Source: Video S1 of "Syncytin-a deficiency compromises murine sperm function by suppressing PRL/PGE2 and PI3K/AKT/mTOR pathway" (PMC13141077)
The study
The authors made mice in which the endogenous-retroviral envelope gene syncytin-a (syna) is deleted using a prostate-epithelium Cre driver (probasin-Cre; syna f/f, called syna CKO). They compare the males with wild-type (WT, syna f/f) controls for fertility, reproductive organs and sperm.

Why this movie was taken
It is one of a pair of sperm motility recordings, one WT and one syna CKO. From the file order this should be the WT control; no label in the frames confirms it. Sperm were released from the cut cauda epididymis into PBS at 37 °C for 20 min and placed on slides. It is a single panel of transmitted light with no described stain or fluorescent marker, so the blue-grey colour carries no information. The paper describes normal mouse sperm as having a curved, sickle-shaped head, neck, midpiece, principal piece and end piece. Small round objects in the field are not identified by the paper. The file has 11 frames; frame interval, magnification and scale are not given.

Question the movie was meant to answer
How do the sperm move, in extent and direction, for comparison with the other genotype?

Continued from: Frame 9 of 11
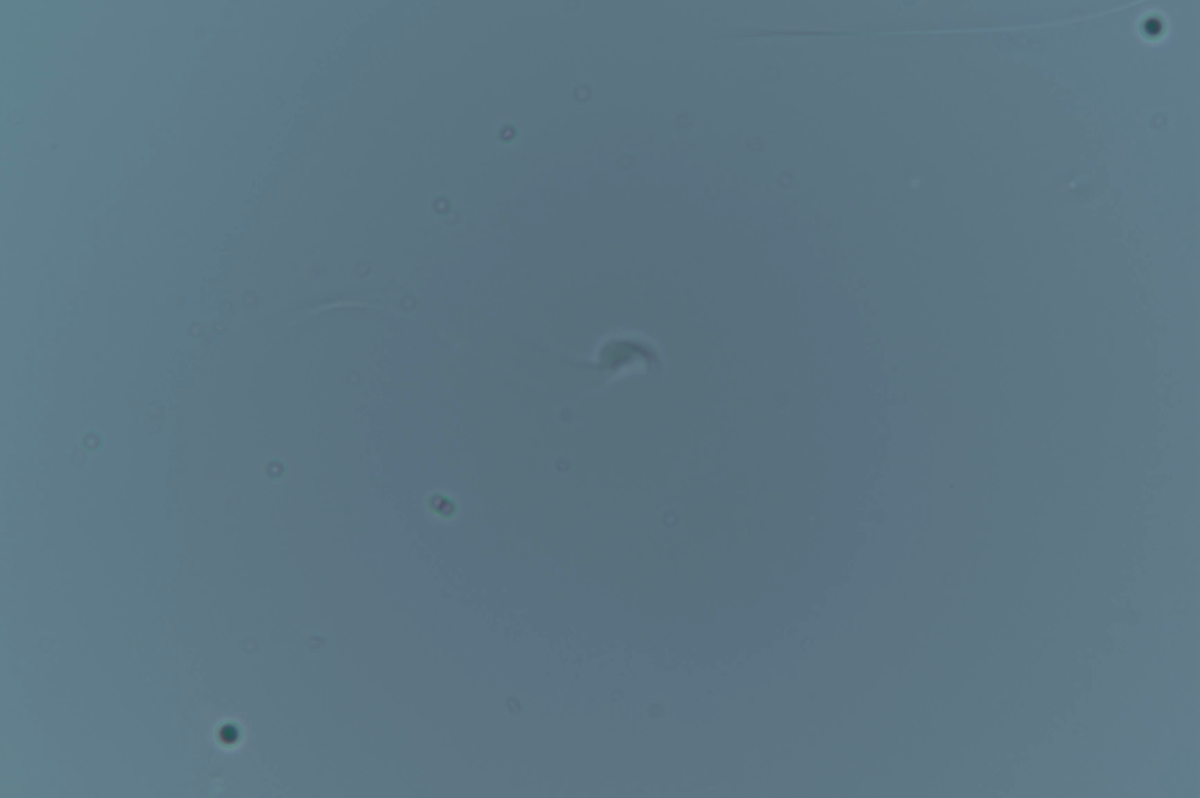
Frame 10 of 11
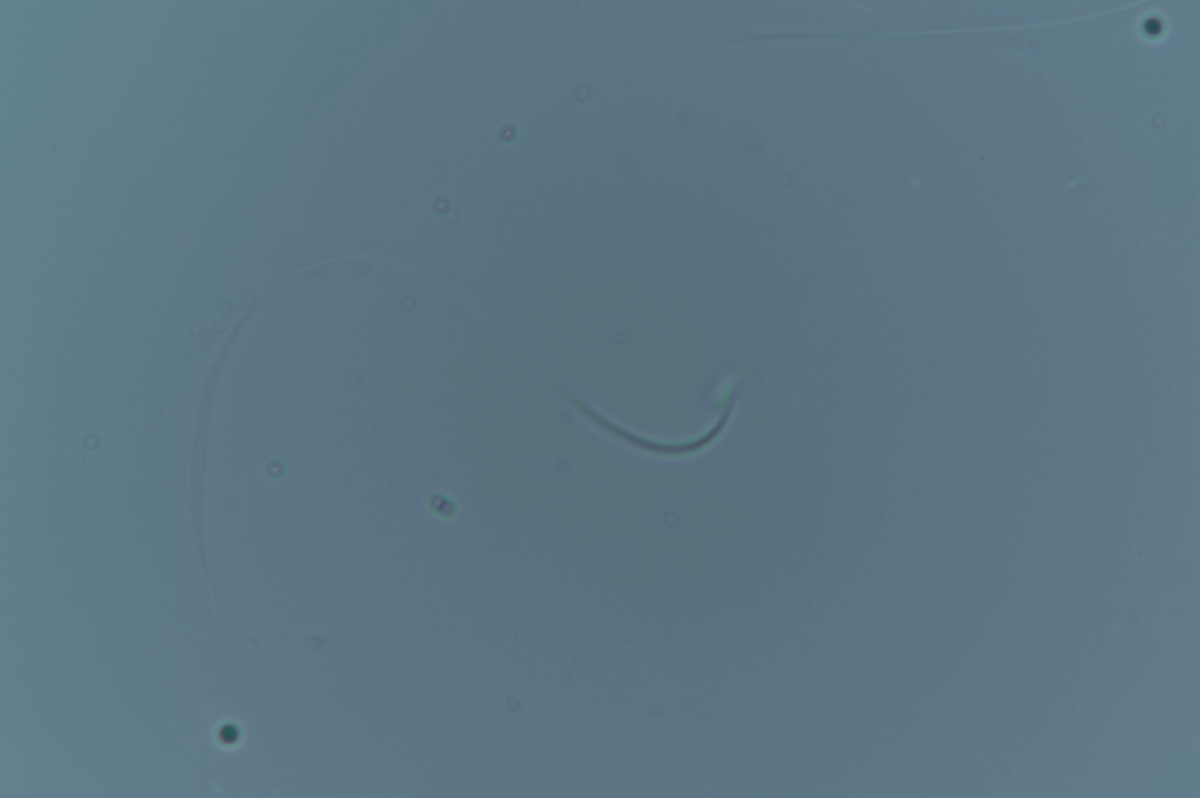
The sperm is still swimming head first and has thrown its front tail into a deep new bend. The neck has moved forward about two head lengths, and its track bends further toward the hook side even though the head itself has swung sharply the other way. The head is therefore yawing from side to side on top of a steadily curving path. The head has gone soft, with its hook reduced to a faint arc on the same side as before, so it has probably tilted out of the focal plane rather than turned over.

Frame 9's nearly straight front segment has given way to a strong curve, probably as dynein-driven sliding rebends it. The curve is again concave away from the hook, suggesting a recurring bend, though one deep curve is not hyperactivation. The rear bend lies much farther tailward, supporting travel toward the tip.

The tail can now be followed through a faint stretch and around toward the dark body, roughly fourteen head lengths, and its rear bend is concave toward the hook, matching the curve of the path.

At the upper edge a faint curved outline has appeared just outside the old filament, probably part of another cell reaching the field.

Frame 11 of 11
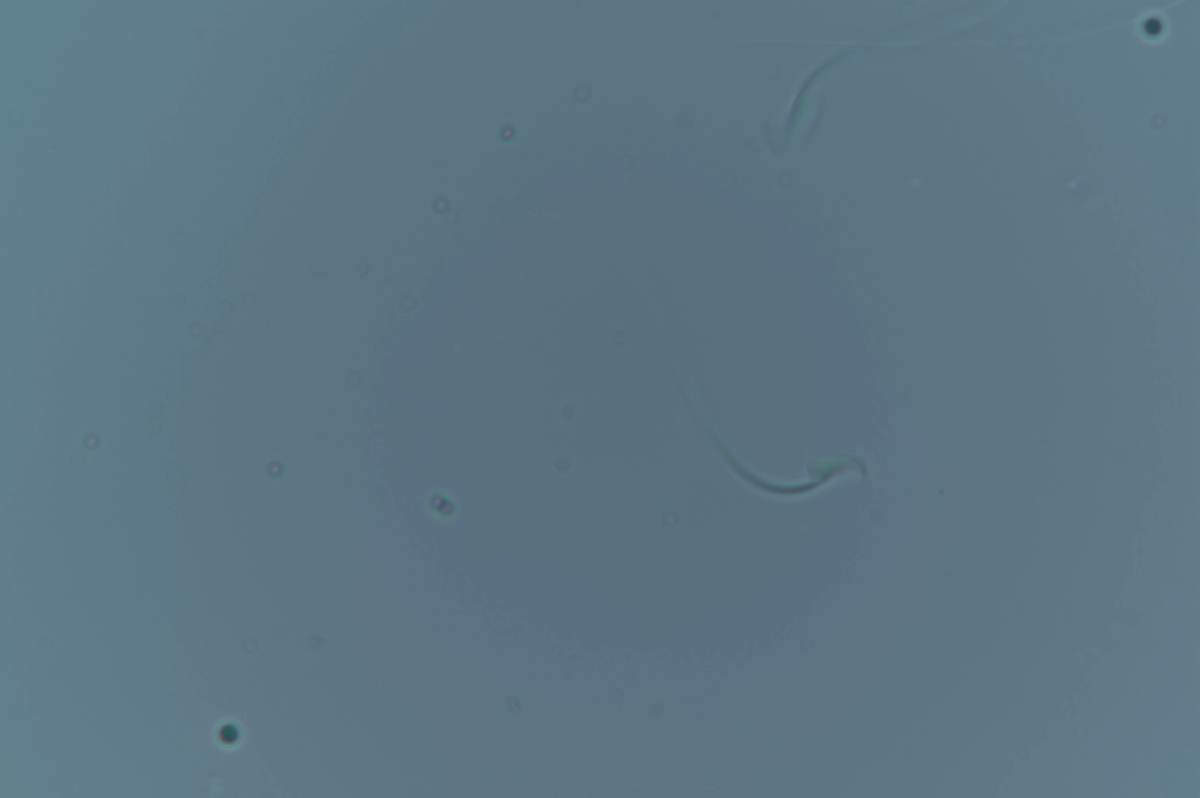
The first sperm is still progressing head first, and its head has swung back toward the hook side after frame 10's opposite swing, supporting side-to-side yaw. Its neck has advanced about two head lengths, and the path curves further toward the hook. The hook is sharp again on its unchanged side, which fits a tilt and return; other mouse sperm make such an abortive roll once per beat, and those that never complete a roll swim in circles (PMC4354980). A full roll between frames is not excluded. The bend behind the neck has opened but stays concave away from the hook, so this bias recurs without showing hyperactivation. The far tail has left the dark body; a faint streak farther forward is probably its rear bend, drawn along and swept sideways.

A second motile sperm has entered from the upper edge, probably head first, near the faint outline of the previous frame. It reaches between two and three head lengths inside and trails its own flagellum across the older filament. That filament now bows more than in any earlier frame, perhaps flexing or disturbed by the newcomer, but does not progress. The movie therefore shows vigorous, yawing progression along a curved path in one sperm and probable entry of another, but no measurable speed or motile fraction.

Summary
Cauda sperm swim because dynein slides the axoneme's doublets, and the resulting bends travel tailward and push on the fluid. That mechanism comes from other work. The movie has no clock, so times are frame numbers. In frames 1–3 only two probable flagella showed. One left the lower edge between frames 1 and 2, while the upper one only flexed weakly. A sperm's head reached the lower edge in frame 4, about ten head lengths from where the first tail vanished, was well inside by frame 5, and lay in focus with its hook clear in frame 6. It then swam head first across the field through frame 11, trailing a flagellum of roughly fourteen head lengths. Its flagellum formed and reversed bends, its head yawed and tilted, and its steps varied from about one to two and a half head lengths. The round bodies stayed still throughout, so flow did not carry it. Whether it was the sperm that left earlier is unknown; its far tail in frame 7, lying along the lower edge, makes an approach from that side possible. A second motile sperm showed faintly at the upper edge in frame 10 and entered in frame 11, crossing the upper filament.

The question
Partly answered. One sperm clearly moved progressively (frames 5–11). From frame 6 to 11 its neck ended roughly seven to eight head lengths away, against the eight to nine summed from its steps, so little travel was wasted. Its direction curved smoothly: the neck positions of frames 5–11 lie within about a third of a head length of a circle four to five head lengths in radius, and the heading turned by somewhat more than a right angle toward the hook side. Frame 10's opposite head swing was yaw on top of that curved path. A second sperm probably progressed (frame 11), and one probable flagellum did not. The paper's text names Video S1 as the wild type, although no label in the frames says so. In the paired recording the main sperm's neck shifted only about two head lengths over ten intervals and mostly beat nearly in place, which fits the reported reduction. So few cells, with no frame interval or scale, still prevent a speed, a motile fraction or a firm comparison.

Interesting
1. The bend behind the neck was repeatedly concave away from the hook (frames 6–8, 10, 11), but it was nearly straight in frame 9, and the visible shaft in frame 5 curved the other way. The path curved toward the hook, as did the larger rear bend. This could mean an asymmetric beat, perhaps tuned by calcium, or steering by the nearby glass, or one beat phase sampled repeatedly. Confidence is moderate for the pattern, low for the cause. High-speed tracing of many sperm, with calcium manipulated and chamber depth varied, would test it.

2. The head went soft in frames 5 and 10, yet its hook stayed on the same side in every readable frame. In other mouse sperm, cells that do not complete a roll swim in circles and show an abortive tilt once per beat, while regular rolling averages an asymmetric beat into a straight path (PMC4354980). This cell's curved path and fixed hook side fit the non-rolling kind. Confidence is moderate, because full rolls between frames cannot be excluded. Fast three-dimensional or holographic imaging would decide.

3. The upper filament flexed by about a tenth of a head length between frames while its neighbours stayed fixed, then bowed more as the newcomer crossed it. It could be a tethered sperm flexing, or a passive tail pushed by contact or flow. Confidence is low. A wider view including its head, viability staining and longer recording would separate these.

